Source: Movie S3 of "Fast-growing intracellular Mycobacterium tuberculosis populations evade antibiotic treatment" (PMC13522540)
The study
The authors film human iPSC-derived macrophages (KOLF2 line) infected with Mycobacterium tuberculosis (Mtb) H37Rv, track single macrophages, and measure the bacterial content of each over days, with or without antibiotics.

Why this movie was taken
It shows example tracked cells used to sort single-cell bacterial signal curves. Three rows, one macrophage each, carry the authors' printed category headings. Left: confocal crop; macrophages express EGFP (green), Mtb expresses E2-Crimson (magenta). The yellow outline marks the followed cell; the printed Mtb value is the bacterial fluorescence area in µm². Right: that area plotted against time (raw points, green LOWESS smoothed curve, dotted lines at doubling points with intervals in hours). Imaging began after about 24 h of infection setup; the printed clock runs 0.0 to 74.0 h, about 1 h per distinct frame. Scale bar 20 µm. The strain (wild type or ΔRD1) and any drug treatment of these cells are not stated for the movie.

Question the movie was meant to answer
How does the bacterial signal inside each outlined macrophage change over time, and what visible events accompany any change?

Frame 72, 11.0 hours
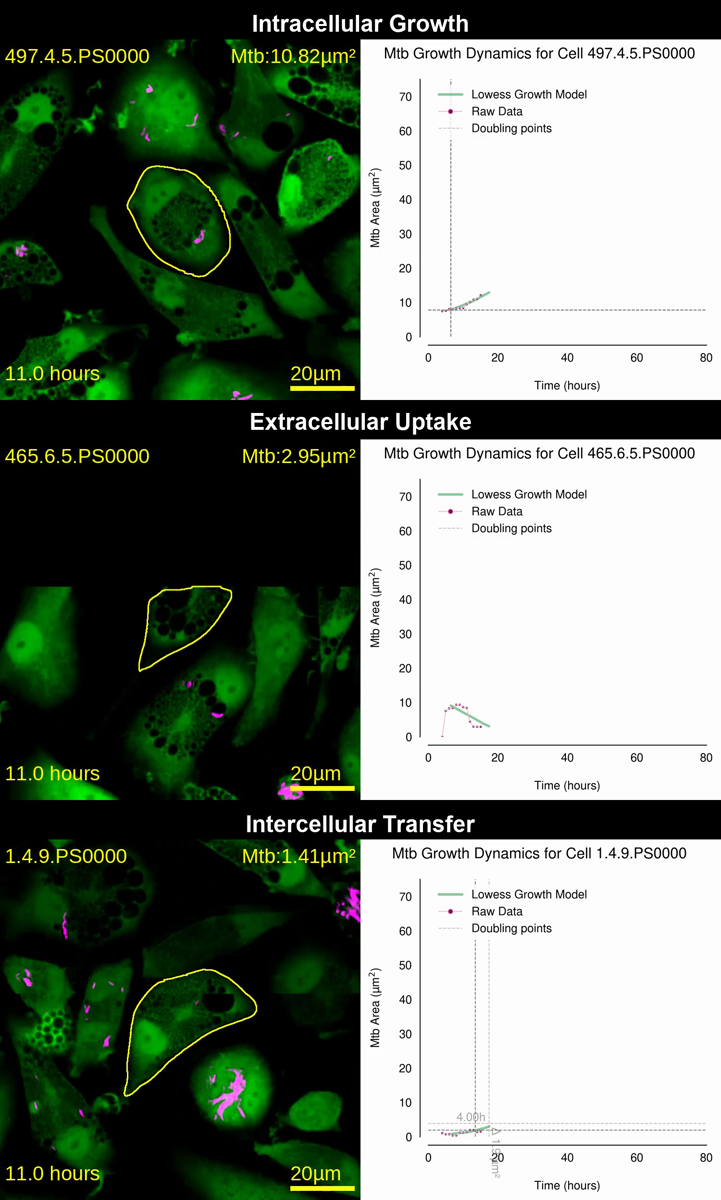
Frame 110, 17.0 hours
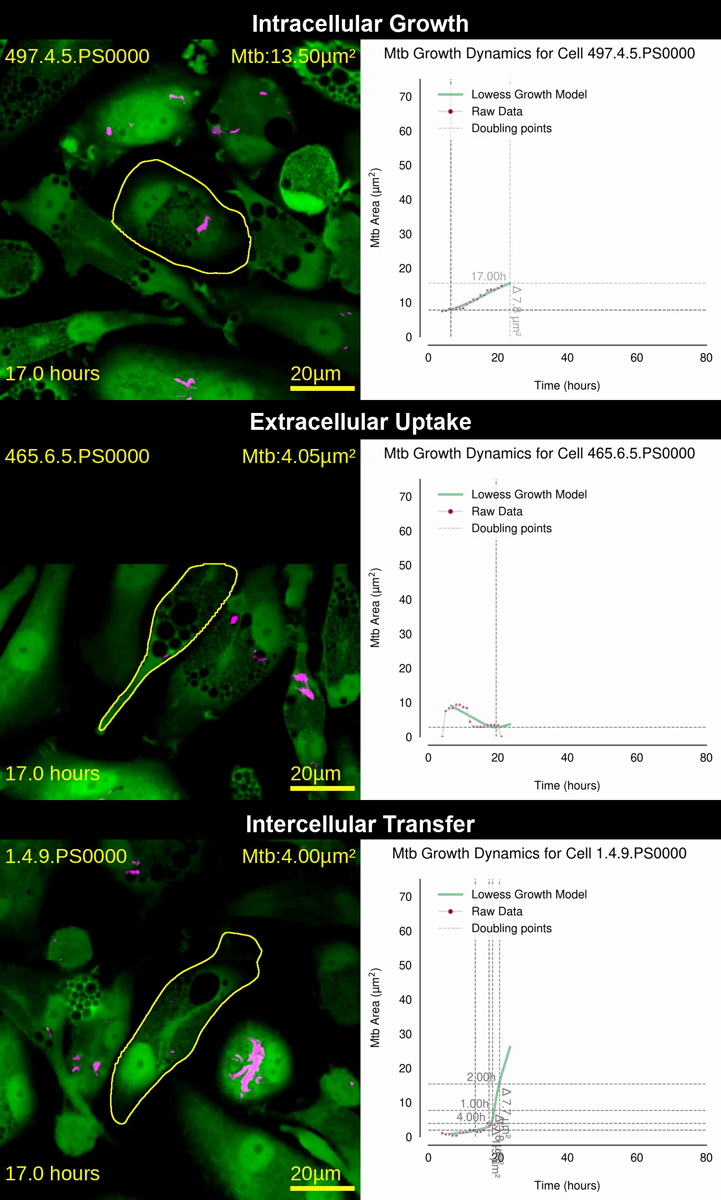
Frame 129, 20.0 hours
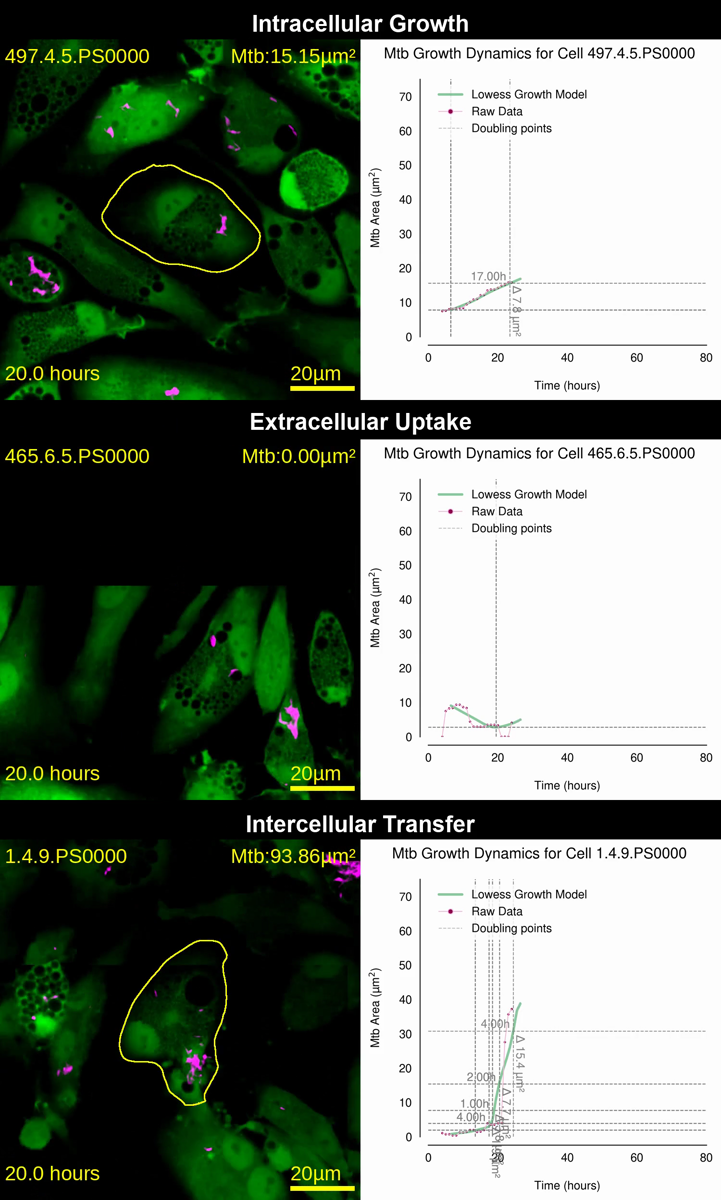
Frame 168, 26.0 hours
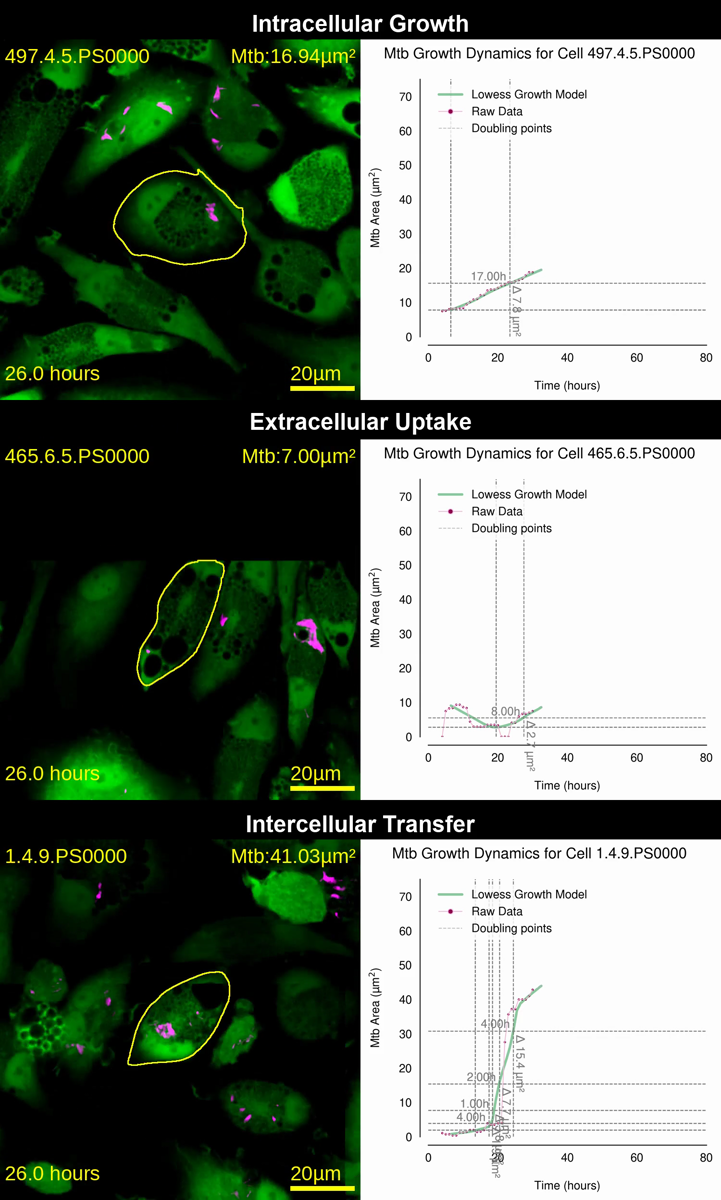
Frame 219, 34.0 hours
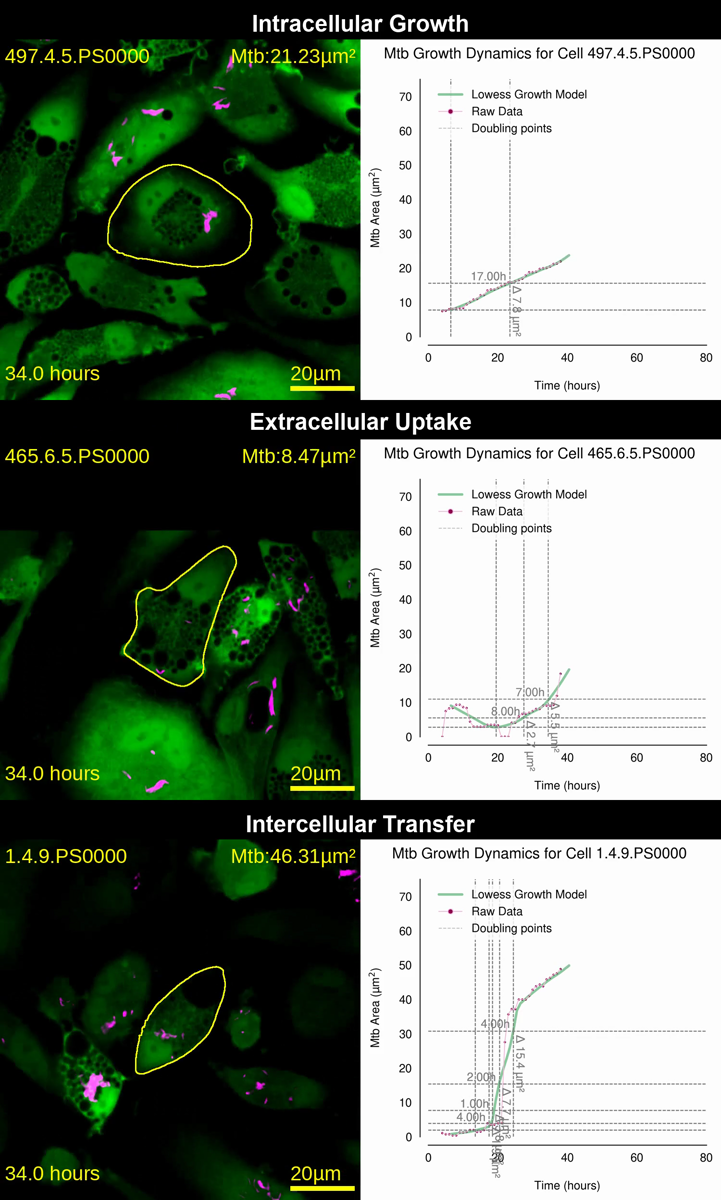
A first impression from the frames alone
One macrophage death appears to distribute Mtb among several new hosts at once. Seen: the neighbour is rounded, EGFP-filled and loaded at 18 h and fragmented by 19 h. The tracked cell holds about 28 to 42 µm² by 21 to 23 h, a small macrophage beside it holds rods by 22 h, and other bordering cells come to show more bacteria. Inference: death of one host multiplies the number of infected cells and gives each recipient a different dose from the same source at almost the same time. This is a natural sibling experiment: by the end the tracked cell carries a dense cluster plus rods, whereas nearby infected cells show smaller loads. Recipient identities and some prior infections are uncertain, and engulfment falls between hourly frames.

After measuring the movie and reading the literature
One dying macrophage passes bacteria to several neighbours
In one of three deaths of heavily infected human macrophages that could be followed, tuberculosis bacteria appeared within about four hours in at least three, and probably four, nearby macrophages in unequal amounts, although bacteria were not labelled by donor, so their source is inferred.

Limits first. The decisive tests, a donor-specific bacterial label, z-stacks and faster frames, cannot be run on this movie, no tool calls remain, and two of the three deaths I scored did not show sharing. What follows is one event.

Seen: a rounded, EGFP-bright macrophage with 77-92 µm² of Mtb sits beside the tracked cell at 15-18 h. At 19 h it is EGFP spheres and debris on bordering macrophages. The tracked cell then goes from 3 to 23-30 µm² by 21-23 h. The cell below, empty for five frames (0.0-0.4), holds 14-16 at 21-23 h. The cell to the right, with 2-5 beforehand, stays low to 22 h and reaches 11.9 at 23 h, after free rods lay beside it at 21 h. A small macrophage has rods from 22 h (3-8), with no traceable past. A non-touching cell stays at zero. The four total 61-79% of the donor's area at 22-25 h, or 49-63% at a stricter threshold. At 19 h most of the load is out of view, so conservation is not demonstrated.

Inferred: at least three recipients (about 80%), perhaps four (about 65%), from the same donor. Only the bottom cell clearly went from empty to infected, so the claim that one death multiplied the number of infected cells is narrower than first written. The 'sibling experiment' is not usable here: cells leave the crop and later box readings swing widely.

Counts: 1 of 3. In row 1 a cell dying at 71-72 h leaves an extracellular clump, watched for 2-3 h. In MOESM4 a cell of about 160 µm² breaks up at 54-56 h with no jump in the adjacent tracked cell; most bacteria leave view, and late uptake by a small neighbour is not excluded. MOESM3 is too coarse.

The paper shows this very cell (Fig. S1C) as transfer from one cell to one cell, links transfers largely to death, and tallies them per recipient. I found no co-recipient analysis in what I read. Its movie legend puts the jump at about 13 h; the clock shows 19-21 h.

The biology is known: several macrophages engulf one dead infected cell in zebrafish, and Mtb trapped in pyroptotic human cells passes to neighbours. PMC5319838 raised division of the load and said it was not the case in its human macrophages, where 89% of recipients died. What remains new is one measured example of division in human cells. That the tracked recipient lived to 74 h is seen; that division explains it is untested.

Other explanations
1. Recipients already held the bacteria out of focus. For: right cell 2-5 µm² before, focus fluctuates, few z-slices. Against: the tracked and bottom cells rise at 20-21 h as the donor disappears; bottom at 0.0-0.4 for five frames. About 8%. 2. Only the tracked cell took bacteria in; others carry surface-bound rods or overlapping debris. For: no z-stack; free rods at 21 h. Against: rods move with the small and right cells to 28 h and beyond. About 8%. 3. The donor moved away intact and the rods came from elsewhere. Against: EGFP spheres and debris at its position at 19 h. About 3%. 4. Growth in place. Against: bottom cell 2 to 14 µm² in one hour. Under 1%. 5. For the small cell alone: it is a donor remnant, or took the cluster first and passed bacteria on; it borders the tracked cell at 20-22 h but later moves independently. About 25%, not excluded.

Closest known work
Nearest: PMC12893048 preprint (opened): zebrafish/M. marinum movie of one dying infected macrophage phagocytosed by nearby live macrophages, uninfected and infected. Same: several recipients from one death. Differs: in vivo, M. marinum, no measured split in the passages read. PMC4509513 (opened): states that multiple recruited cells phagocytose dead infected macrophages, citing Davis & Ramakrishnan 2009 (original not read; the id tried was not available). PMC7210277 (opened): Mtb in THP-1 cells; about 25% of bacilli lost at pyroptosis, the rest trapped and phagocytosed by neighbouring cells. PMC5319838 (opened): human MDM and Mtb; recipients of dead cells die in 89%, median 3.2 h, in chains; Discussion says macrophages might divide up one dead cell's load, but that this was not the case there. PMC5350509 (opened): same laboratory, large-clump transfer or efferocytosis followed by rapid death, unpublished. Left as new: one measured example of unequal sharing among identified neighbours for Mtb in human iPSC-derived macrophages.

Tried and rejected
Whole-crop totals are dominated by cells entering and leaving. A component list was replaced by per-cell boxes; two thresholds compared. The printed 93.86 µm² at 20 h was rejected as a dose because the outline encloses an adjoining body/debris. Co-recipient growth comparison abandoned: small-cell boxes read 0 at 30-32 h although the cell is visible, and 25.6 at 57 h then 3.5 at 59 h; tracked reads 10.9 at 32 h against 40 at 36 h; right stays near 8-16 to 57 h; bottom, identity uncertain, 13-54 at 55-73 h. These swings show focus and box errors as large as some of the transfers claimed for the small cell. The loaded vacuolated neighbour (120 µm² at 57 h) absent from its place at 58 h was not scored: it may have moved out, and the tracked cell's printed value changed only from 84 to 92. Row 2's neighbour at 31-34 h and a small loaded cell at the left of row 1 (58-62 h) were viewed, not quantified and not in the 1 of 3 count.

